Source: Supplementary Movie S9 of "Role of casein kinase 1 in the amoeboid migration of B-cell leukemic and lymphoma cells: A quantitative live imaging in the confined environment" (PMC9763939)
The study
The authors inject human B-cell leukemia and lymphoma cells under a layer of agarose, which confines them against the dish, film them live, and track their nuclei to measure migration and the effects of inhibitors.

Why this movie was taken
It is one of a set comparing HG-3 cells (a chronic lymphocytic leukemia line) given solvent only, a casein kinase 1 inhibitor or a ROCK inhibitor. Here the cells were treated with 10 µM Y27632, which inhibits ROCK, a kinase that drives actomyosin contractility, for 30 min. Single panel: grey is transmitted light (phase contrast in the methods), blue is Hoechst 33342 in nuclei. One frame per 10 s, 120 frames; the printed clock runs from 00:00 to 19:50 (read as min:s). Scale bar 50 µm.

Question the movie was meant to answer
What shapes do confined HG-3 cells take, and how do they move, when ROCK is inhibited?

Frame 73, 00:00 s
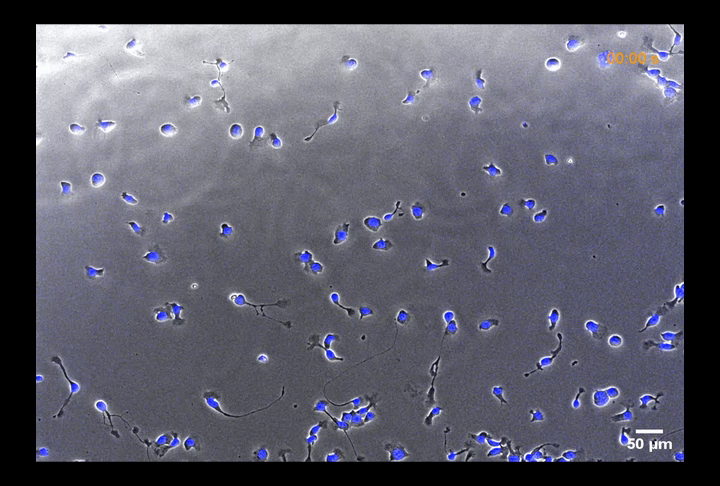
These are human B-cell leukemia cells pressed between an agarose layer and the dish, where lymphoid cells usually crawl in an amoeboid way. Actin polymerization pushes the front out, while myosin II squeezes the cortex, pulls in the rear and helps bring the bulky nucleus forward. ROCK sustains that contraction by keeping myosin light chain phosphorylated. With ROCK blocked by Y27632 for 30 minutes, the movie asks what the cells can still do when protrusion continues but contraction is weak.

The population already looks like cells that extend but retract poorly. Many have a compact body holding the Hoechst-stained nucleus and one or more thin, nucleus-free processes, some well over 100 µm long, many times the width of the body. Several processes branch or end in flattened, phase-dark pads, which suggests that actin-driven spreading persists far from the nucleus, probably at several competing fronts. A still frame cannot tell whether a given process is an unretracted tail or an advancing front that the nucleus has failed to follow; movement will. The response is uneven: other cells are short with ruffled-looking margins, and a few stay round and phase-bright, perhaps poorly attached or less confined. Without untreated cells here, attributing these shapes to ROCK inhibition rests on the companion movies.

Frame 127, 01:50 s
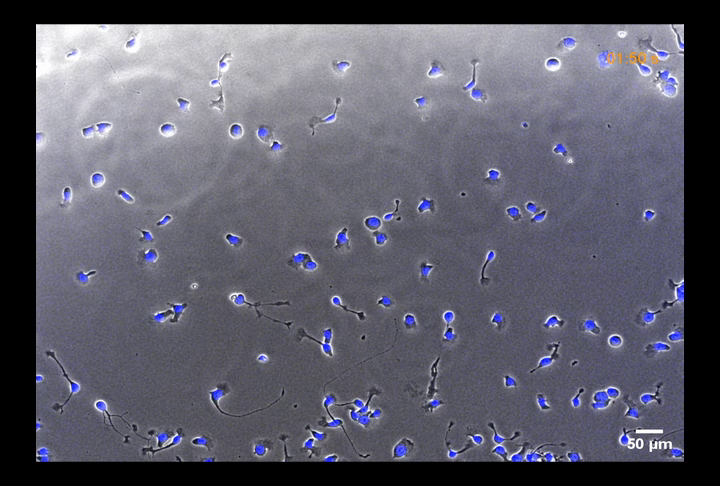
Two modes of behaviour now separate. Compact cells crawl well with ROCK inhibited: several carry their nuclei about 20–40 µm in under two minutes behind flattened, changing fronts. One pulls in a side process and becomes compact, so retraction is not abolished; residual myosin activity, or actin turnover with release of adhesion, may suffice at short range.

Most cells with long processes keep their nuclei almost in place while the distal pads remodel. In one, the phase-dark pad advances roughly 20 µm while the rounded nuclear body stays behind, stretching the link into a thin neck. That process is an advancing front the nucleus fails to follow, probably because contraction cannot bring the body forward.

The longest thread, which seemed to join a compact cell, keeps its position and its end as that cell moves about 14 µm away. So it either broke from that cell earlier or never belonged to it. Its lack of recoil suggests it is slack or stuck to the substrate.

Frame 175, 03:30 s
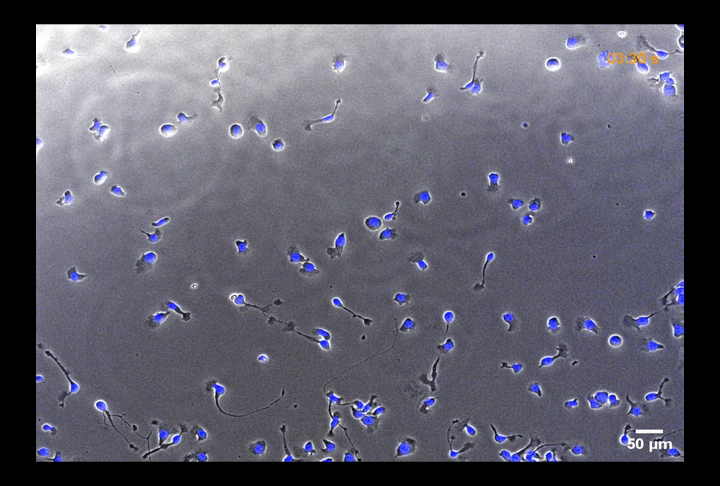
Spreading still outpaces cell-body transport. In three long-process cells the distal pads advance about 15 µm more, yet their nuclei barely move and the necks lengthen. This strengthens the reading that these processes are live fronts pulling on a body that weak rear contraction fails to deliver.

Compact cells can still choose a new direction. One puts out a thin process, then spreads a lamella on the opposite side as the process shortens within about a minute. Residual contractility or actin disassembly could do this; it also suggests that a short cell can let one front win, while distant fronts in long cells are harder to coordinate. Even so, one branched cell pulls back a distal arm, so long processes are not all permanent.

A phase-dark, Hoechst-negative process now looks separate from the cell below it, yet its end keeps remodelling. It may be a nucleus-free fragment with its own working actin, although a connection too thin to see remains possible.

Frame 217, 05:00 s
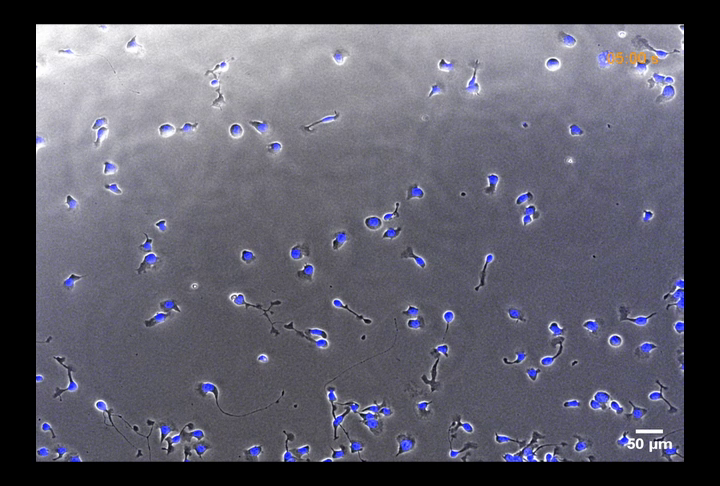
Two kinds of long process can now be told apart. In the cell with the sweeping curved thread, the lamella advances and the nucleus follows by nearly 20 µm, while the far end of the thread stays put and the thread lengthens. This is a true unretracted tail, as expected if weak rear contraction cannot release it; in monocytes, too, the same ROCK inhibitor elongates trailing ends (PMC4848558).

The other kind can form quickly: a compact cell pushes its lamella away from an almost stationary nucleus and draws out a neck within 90 seconds. Several older fronts, though, have stalled or narrowed, so protrusion is not outpacing the nucleus everywhere.

Some processes also shorten or come apart. A two-armed cell near the field's edge loses roughly a quarter of one arm's reach, while a separate process grows in from beyond the field. In the neighbouring round-bodied cell, the pad at a process tip parts from its shaft soon after 04:00 and changes shape a few micrometres away, so the link has broken or thinned beyond visibility. The Hoechst-negative piece keeps its shape as the cell below shifts slightly away, and a cell above now crawls up to its free upper end; that contact is new and does not show ownership.

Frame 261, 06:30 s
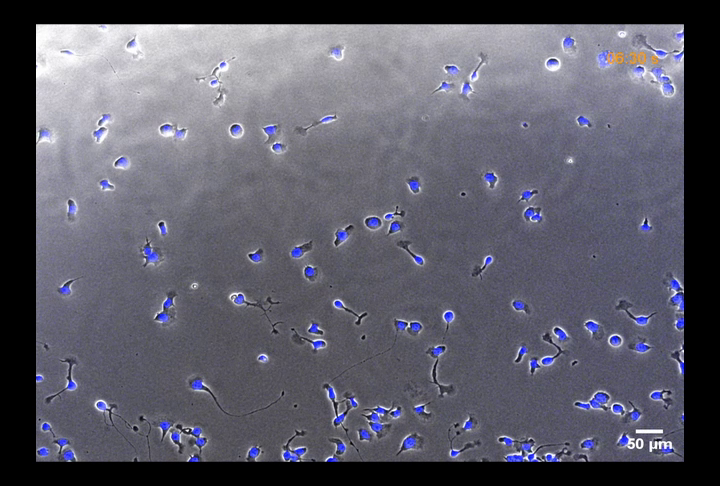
The distal fronts can now be seen collapsing as well as advancing, and the nucleus responds little either way. In one straight-necked cell the process shortens by about 20 µm while its end spreads into a new lamella closer to the body, yet the nucleus shifts only a few micrometres. Probably the tip detached and actin was rebuilt along the shaft, with too little tension to haul the body. A nearby cell does the reverse, pushing its pad outward and lengthening its neck.

Rear release is not uniformly lost. One short cell draws in its curved tail as the nucleus moves off, whereas the sweeping-tail cell advances another 20 µm with its tail end still anchored. Residual contractility and adhesion probably differ between cells.

The Hoechst-negative process swings its far pad and spreads it anew while its pointed upper end stays exactly where it was. The cell above touches that end, but the contact is recent and the process behaved the same way before it, so a nucleus-free fragment remains likelier than that cell's front. A compact cell crawls about 30 µm past its neighbour to the long thread's end; that contact is newly made and does not show ownership.

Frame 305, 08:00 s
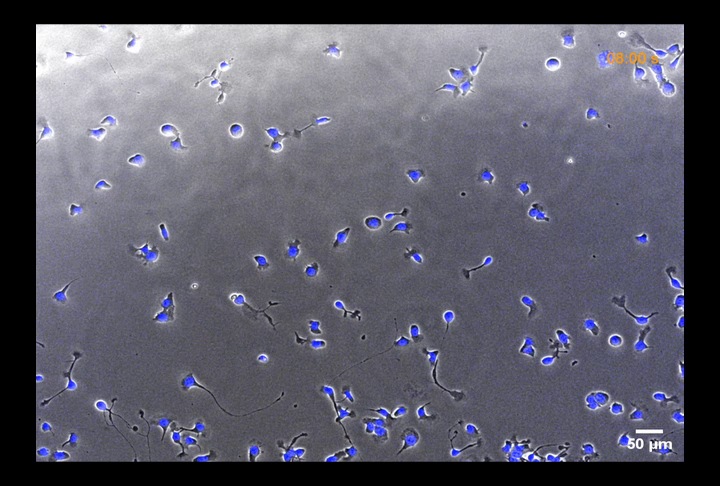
Distal fronts again both collapse and grow, but the clearest event is a reversal. One long-necked cell keeps its two-ended shape for the first half of the interval, then its pad narrows and draws in by roughly 25 µm, leaving a compact cell with a small ruffled edge. Its nucleus moves only a few micrometres, so the front came back to the body; probably its adhesions let go and residual contraction or actin disassembly took up the neck. Long and compact are therefore interconvertible states. A neighbour does the opposite, lengthening its neck about 20 µm ahead of a stationary nucleus.

The Hoechst-negative process pushes its far pad out by some 25 µm while its upper end stays fixed. The cell above moves about 14 µm and starts to slide past that end instead of drawing out from it, so the two are in contact but probably not one cell.

The cell at the longest thread moves about 30 µm down to the thread's bend, uncovering the upper stretch it had been covering. The exposed thread lies where it lay before, so the cell is probably crawling along it, not dragging it.

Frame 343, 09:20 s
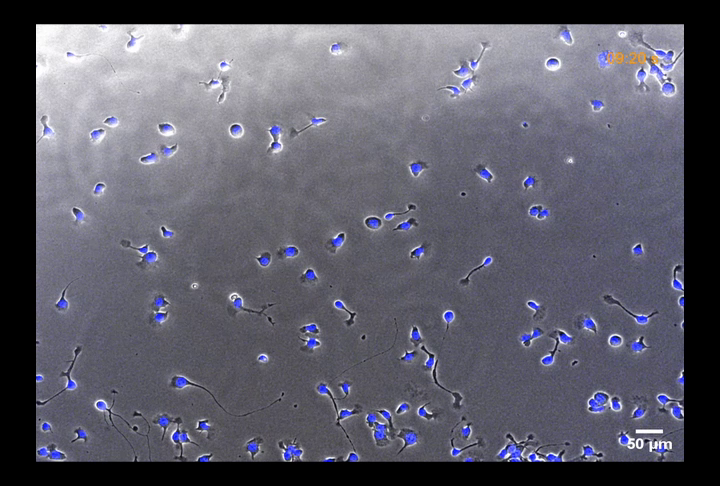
Nuclear transport depends on where the drag lies. The sweeping-tail cell carries its nucleus about 15 µm farther while the tail tip stays anchored, so traction at the front probably moves this body even though the rear does not release. In a two-armed cell, by contrast, one pad advances about 20 µm and the nucleus hardly shifts. A short cell newly draws out a neck of about 35 µm, mostly late in the interval. Another keeps its nucleus still as its branched end loses side arms and spreads one pad in a new direction, perhaps as one actin front outcompetes the others. The branched cell with the rounded body starts a fresh lamella close to that body.

The upper cell slides about 12 µm alongside the Hoechst-negative process, drawing out a dark extension behind it. The process's pointed upper end now lies exposed against the cell's flank, in its old place, while its far pad turns and spreads anew. The two bodies touch without being continuous, which favours a nucleus-free fragment.

The cell at the longest thread leaves it, exposing one continuous, nucleus-free strand with the same bend it had before the cell came. A crawling cell has passed along it without shifting it, so it is probably stuck down along its length.

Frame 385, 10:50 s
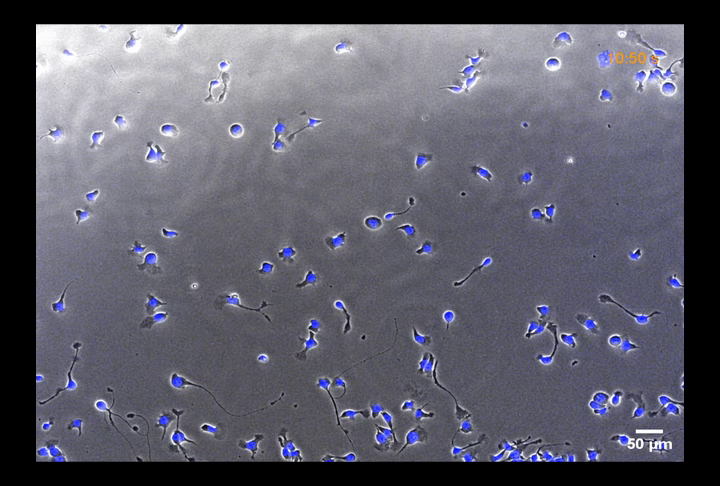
A long-process cell can start to reverse its polarity without first retracting its old arm. In the branched cell with the rounded body, the young lamella expands round to the opposite side of the nucleus, and the nucleus shifts about 10 µm that way while the branched arm stays nearly in place. If this continues, the old arm will become a tail, so front and tail may be successive roles of one process. Probably actin assembly restarted near the body, with contraction too weak to clear the arm.

The Hoechst-negative process advances its pad about 25–30 µm and meets the cell below, while its upper end does not move. Two cells now lie beside that end, and the advance draws neither of them after it, so the pad is not visibly coupled to a nucleus.

In the straight-necked cell, the pad narrows while the tip reaches about 15 µm farther, so reach and spreading are separable. A long-necked cell at the field's edge becomes compact. The longest thread, now without an attached crawler, keeps its shape, consistent with a passive strand.

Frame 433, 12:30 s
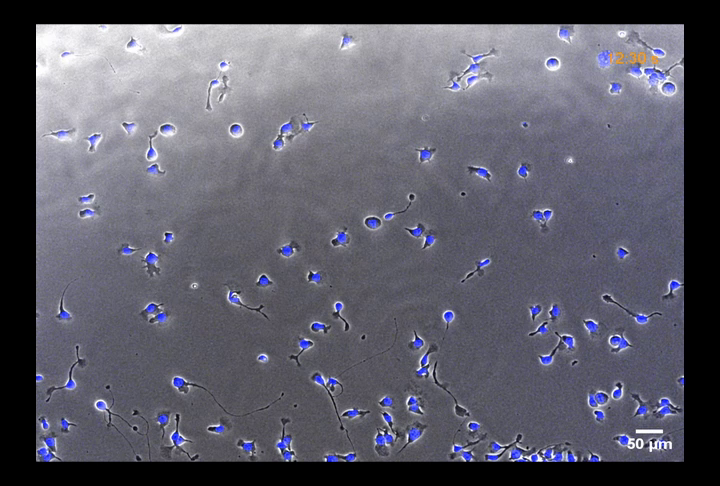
The Hoechst-negative process behaves as if it works without the bodies beside it. Those cells rearrange and move off while its upper end stays in place, leaving a gap. Its lower pad draws together and the neighbour below separates. A nucleus-free fragment fits best, though an invisible link cannot be excluded.

The branched cell does not complete the reversal I anticipated. Its new lamella collapses to a narrow projection while the old arm remains, so starting a front is easier here than stabilizing one.

In two necked cells, lamellae bud from the shaft close to the body; in the straight-necked one the tip also retreats about 15 µm, and neither nucleus moves far. Probably actin assembly restarts along the neck when distal adhesion fails.

New necks still form: one cell of a separating pair draws out a process of about 35 µm. The sweeping-tail cell stalls, tail unreleased, so its earlier transport was episodic.

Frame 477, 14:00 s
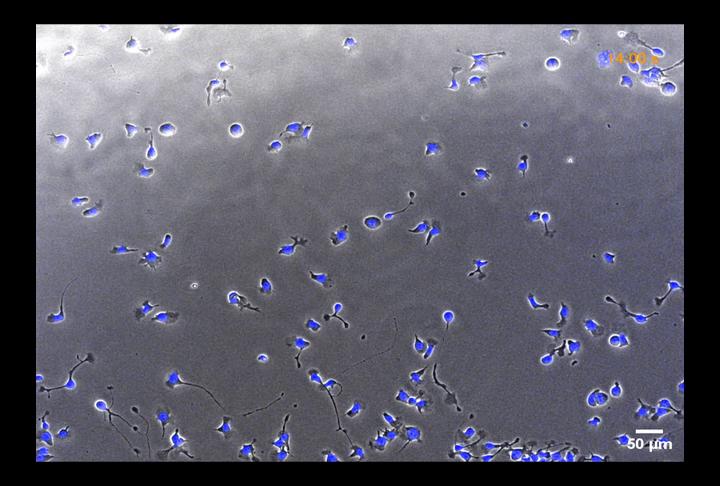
A nucleus-free process can apparently remodel itself. The Hoechst-negative piece has no visible cell body attached: both bodies near its upper end move farther off without dragging it. Yet a swelling forms on its shaft, its old tip collapses, a pad is rebuilt higher up and a small dark remnant stays beyond. This further supports a detached fragment with its own actin machinery, although a hidden link is still possible. In other work, anucleate platelets build Arp2/3-dependent lamellipodia (PMC7666582), so a front does not need a nucleus.

Nucleated cells do much the same. In the bridging pair, the lower cell's arm shortens by about 20 µm and spreads partway along, while its nucleus stays put. Another cell sprouts a second pad-tipped branch from its neck. The branched cell's old arm also shortens, by about 20 µm. New fronts are therefore probably assembled wherever attachment allows, without a nuclear response.

The sweeping-tail cell resumes moving, its nucleus advancing about 12 µm, while its tail end stays anchored. The far part of the tail looks beaded, perhaps because it is being drawn thin. It fades only at the bend, where a neighbour's lamella now reaches it, so this is not good evidence of a break.

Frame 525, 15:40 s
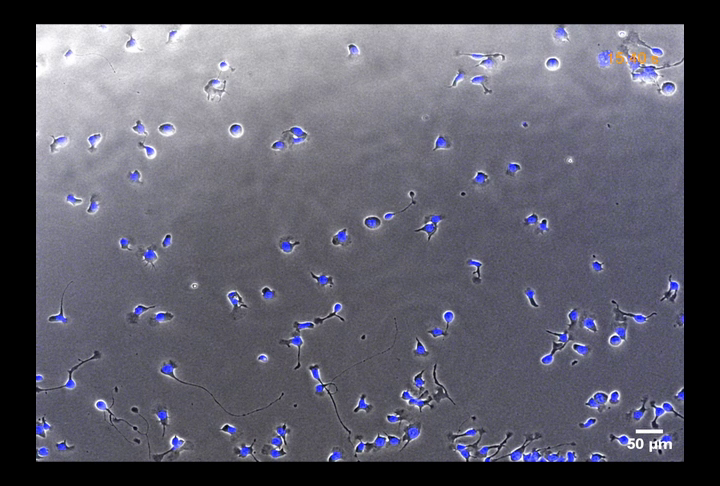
Front and nucleus can still be reunited with ROCK inhibited, and not only by pulling the front back. In the separating pair, the long-necked cell's neck progressively shortens and its nucleus moves roughly 17 µm toward the lamella, leaving a compact cell. Some inward tension evidently reaches this nucleus, perhaps from residual myosin activity, with adhesion at the front holding long enough to pull against.

Elsewhere, competing protrusions are being resolved. A two-armed cell shortens one arm while the other pushes its pad nearly 20 µm farther to a neighbour, the nucleus staying still. The branched cell draws its old arm in to a stub as a broad lamella spreads from another side of its body, so even a long arm can eventually be cleared. A bent cell shortens its foot as the nucleus shifts about 10 µm toward the opposite end. In the bridging pair, the lower cell again spreads lamella along its arm rather than at the tip, its nucleus almost stationary.

The sweeping-tail cell advances another 20 µm, and its tail runs on as one smooth curve, stretched without releasing. The Hoechst-negative piece changes its pad while its upper end stays put.

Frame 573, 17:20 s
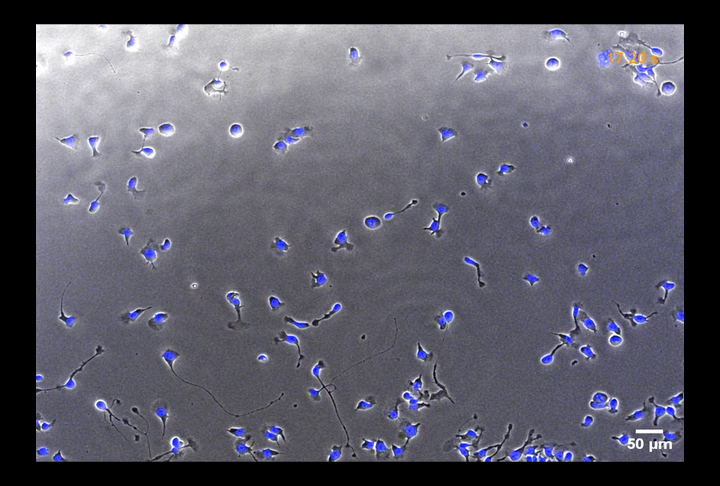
Rear release can be nearly complete under ROCK inhibition, at least over short distances. A compact cell draws in most of its thick tail over little more than a minute as its nucleus advances roughly 28 µm, and puts out small projections on both sides, as if choosing a new front. Residual myosin or actin disassembly probably suffices for a short, wide tail. The sweeping-tail cell is the contrast: its nucleus moves another 23 µm or so while the long tail's end stays anchored.

Necks keep forming by two routes. One body stays almost still while its front advances and ends in a broad pad, as in the branched cell, whose new lamella moves out on a neck as the stub of its old arm disappears. In a touching pair, the upper cell carries its nucleus about 20 µm away, drawing out a link between the bodies, perhaps because adhesion between them holds.

The two-armed cell loses its side arm by about 16:50 and keeps one neck with a pad. The bent cell straightens as its foot narrows, and its elongated nucleus swings toward line with the neck. This suggests tension between its two ends, enough to reorient the nucleus but not yet to reunite it with the foot.

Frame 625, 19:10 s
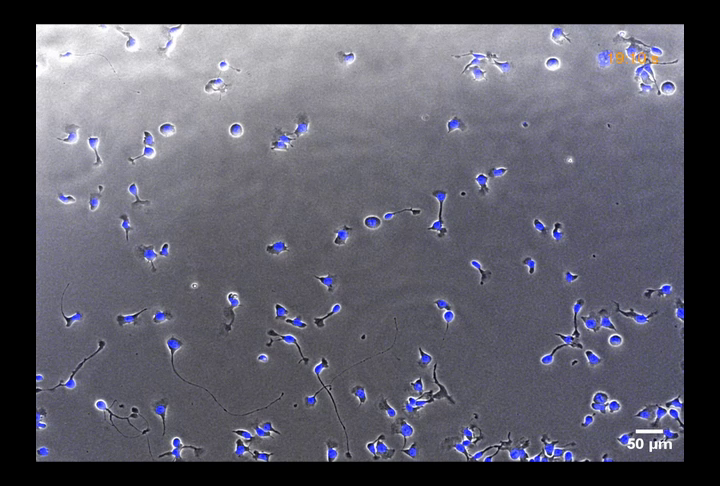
A front close to the nucleus seems to move it more readily than a distant pad. In the bent cell, the old foot shrinks while lamella spreads from the neck nearer the body, and the elongated nucleus advances about 12 µm toward it. Actin has probably reassembled along the shaft, so the remaining tension acts over a shorter link. Compact cells also stay motile: one beside a round, stationary cell crawls around it by about 30–35 µm.

Weak contraction still leaves opposing or linked ends unresolved. A cell with a distal foot now extends a long, pad-tipped arm on the opposite side while its nucleus barely moves. In the touching pair, the upper cell travels another 25 µm or so and the link stretches into a thin strand without parting, so adhesion or a tail still connects them. The sweeping-tail cell gains a little over 20 µm with its tail end still anchored. This is consistent with front traction carrying a nucleus while the rear holds, although no force is measured here.

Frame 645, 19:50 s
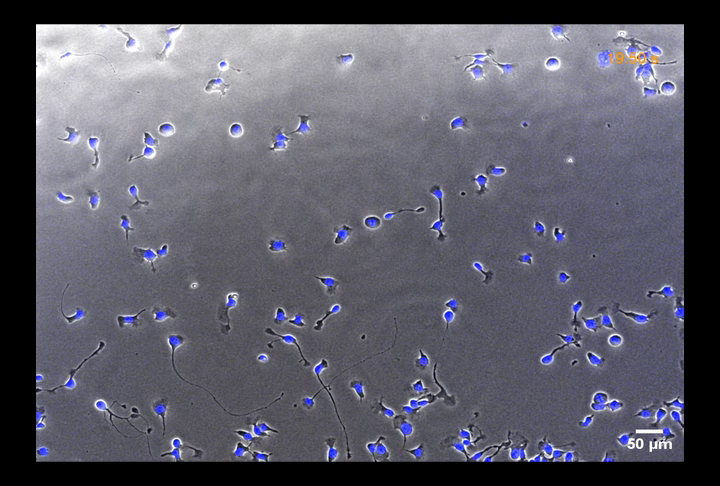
Over these last 40 seconds, short cells still translocate while long cells mostly hold their nuclei in place. The cell rounding its stationary neighbour carries its nucleus another 15 µm or so behind a shifting lamella, and another compact cell draws in its tail as its nucleus moves roughly 13 µm. In the bridging group, the upper cell's neck shortens and now seems to stop short of the cell it touched, with little nuclear movement, so adhesion at its tip probably failed.

Other links persist: the touching pair's strand stays continuous, and the sweeping-tail cell moves only a few micrometres with its tail end anchored. The two-armed cell's nucleus remains between opposing pads. The Hoechst-negative piece reshapes its pad while its upper end stays put.

Across the movie, Y27632-treated cells protrude, branch and migrate, but coordinate front, nucleus and rear unreliably. Weakened actomyosin contraction is the likely cause, though establishing that needs the solvent-treated companion.

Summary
Confined HG-3 cells with ROCK inhibited keep building actin-rich fronts but couple front, nucleus and rear unreliably, probably because actomyosin contraction is weak. At 00:00 compact crawling cells, long-necked or branched cells and a few round cells already coexist. By 01:50 compact cells carry their nuclei 20–40 µm, while long cells advance distal pads and mostly leave their nuclei behind. From 05:00 one process proves to be an unretracted tail: its cell moves about 130 µm over the movie in bouts, its tail end anchored throughout.

The shapes interconvert. Necks collapse or form around 08:00–09:20, and new lamellae bud from shafts at 12:30–15:40. A reversal begun near 09:00 fails by 12:30, yet that cell's old branched arm is drawn in to a stub by 15:40. Contraction is not abolished: one front and nucleus reunite at 15:40, and a short cell nearly clears its tail at 17:20. At 19:50 short cells still translocate, while most long cells hold their nuclei nearly in place.

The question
Confined HG-3 cells under ROCK inhibition take compact, ruffled shapes, single-necked shapes with a distal pad, branched or two-armed shapes and long-tailed shapes; a few stay round and stationary. Compact cells crawl and turn readily. Long cells extend, branch and remodel their fronts, but their nuclei follow poorly or in bouts, and long tails often fail to release. Over two minutes the median tracked nucleus moves about 8 µm, a tenth of them more than 20 µm, and about a quarter less than 3 µm.

The movie answers clearly for range of shapes and modes of movement (00:00, 05:00, 10:50, 19:50; retraction at 08:00 and 17:20). It answers only partly for ROCK's role, because cells were already altered at 00:00. In the solvent-treated companion most cells are compact, a few have short necks or tails, and nuclei move somewhat more (median about 10 µm in two minutes). That fits impaired retraction with only modest slowing, as reported for monocytes given the same inhibitor (PMC4848558), but it is one movie each, with different cell density and contrast, and I did not count shapes.

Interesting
First, a Hoechst-negative piece remodels its pad throughout while its upper end hardly moves and neighbouring bodies come and go, sliding past it at 08:00–09:20. It is probably a nucleus-free fragment with self-sufficient actin machinery; a tip pad that parts from its shaft soon after 04:00 suggests how fragments may arise. Anucleate platelets build Arp2/3-dependent lamellipodia (PMC7666582). Fairly confident; a hidden link is possible. Test: membrane dye and LifeAct imaging, then photobleaching to check for cytoplasmic continuity.

Second, lamellae arise along necks, not only at tips (06:30, 12:30, 14:00). Weak contraction may let front signals restart locally where adhesion allows. Confident in the event, unsure of the cause. Test: Rac activity and adhesion reporters, with Y27632 washout and the myosin II inhibitor blebbistatin (in a form stable under the imaging light).

Third, the sweeping tail lengthens from roughly 160 to 280 µm without visibly breaking, so the cell must supply membrane, perhaps from folds or by exocytosis, and front traction can probably move a nucleus without rear release. Confident in the lengthening; the source is a guess. Test: membrane tension probes, exocytosis inhibitors, and laser cutting of the tail to see whether the nucleus speeds up.

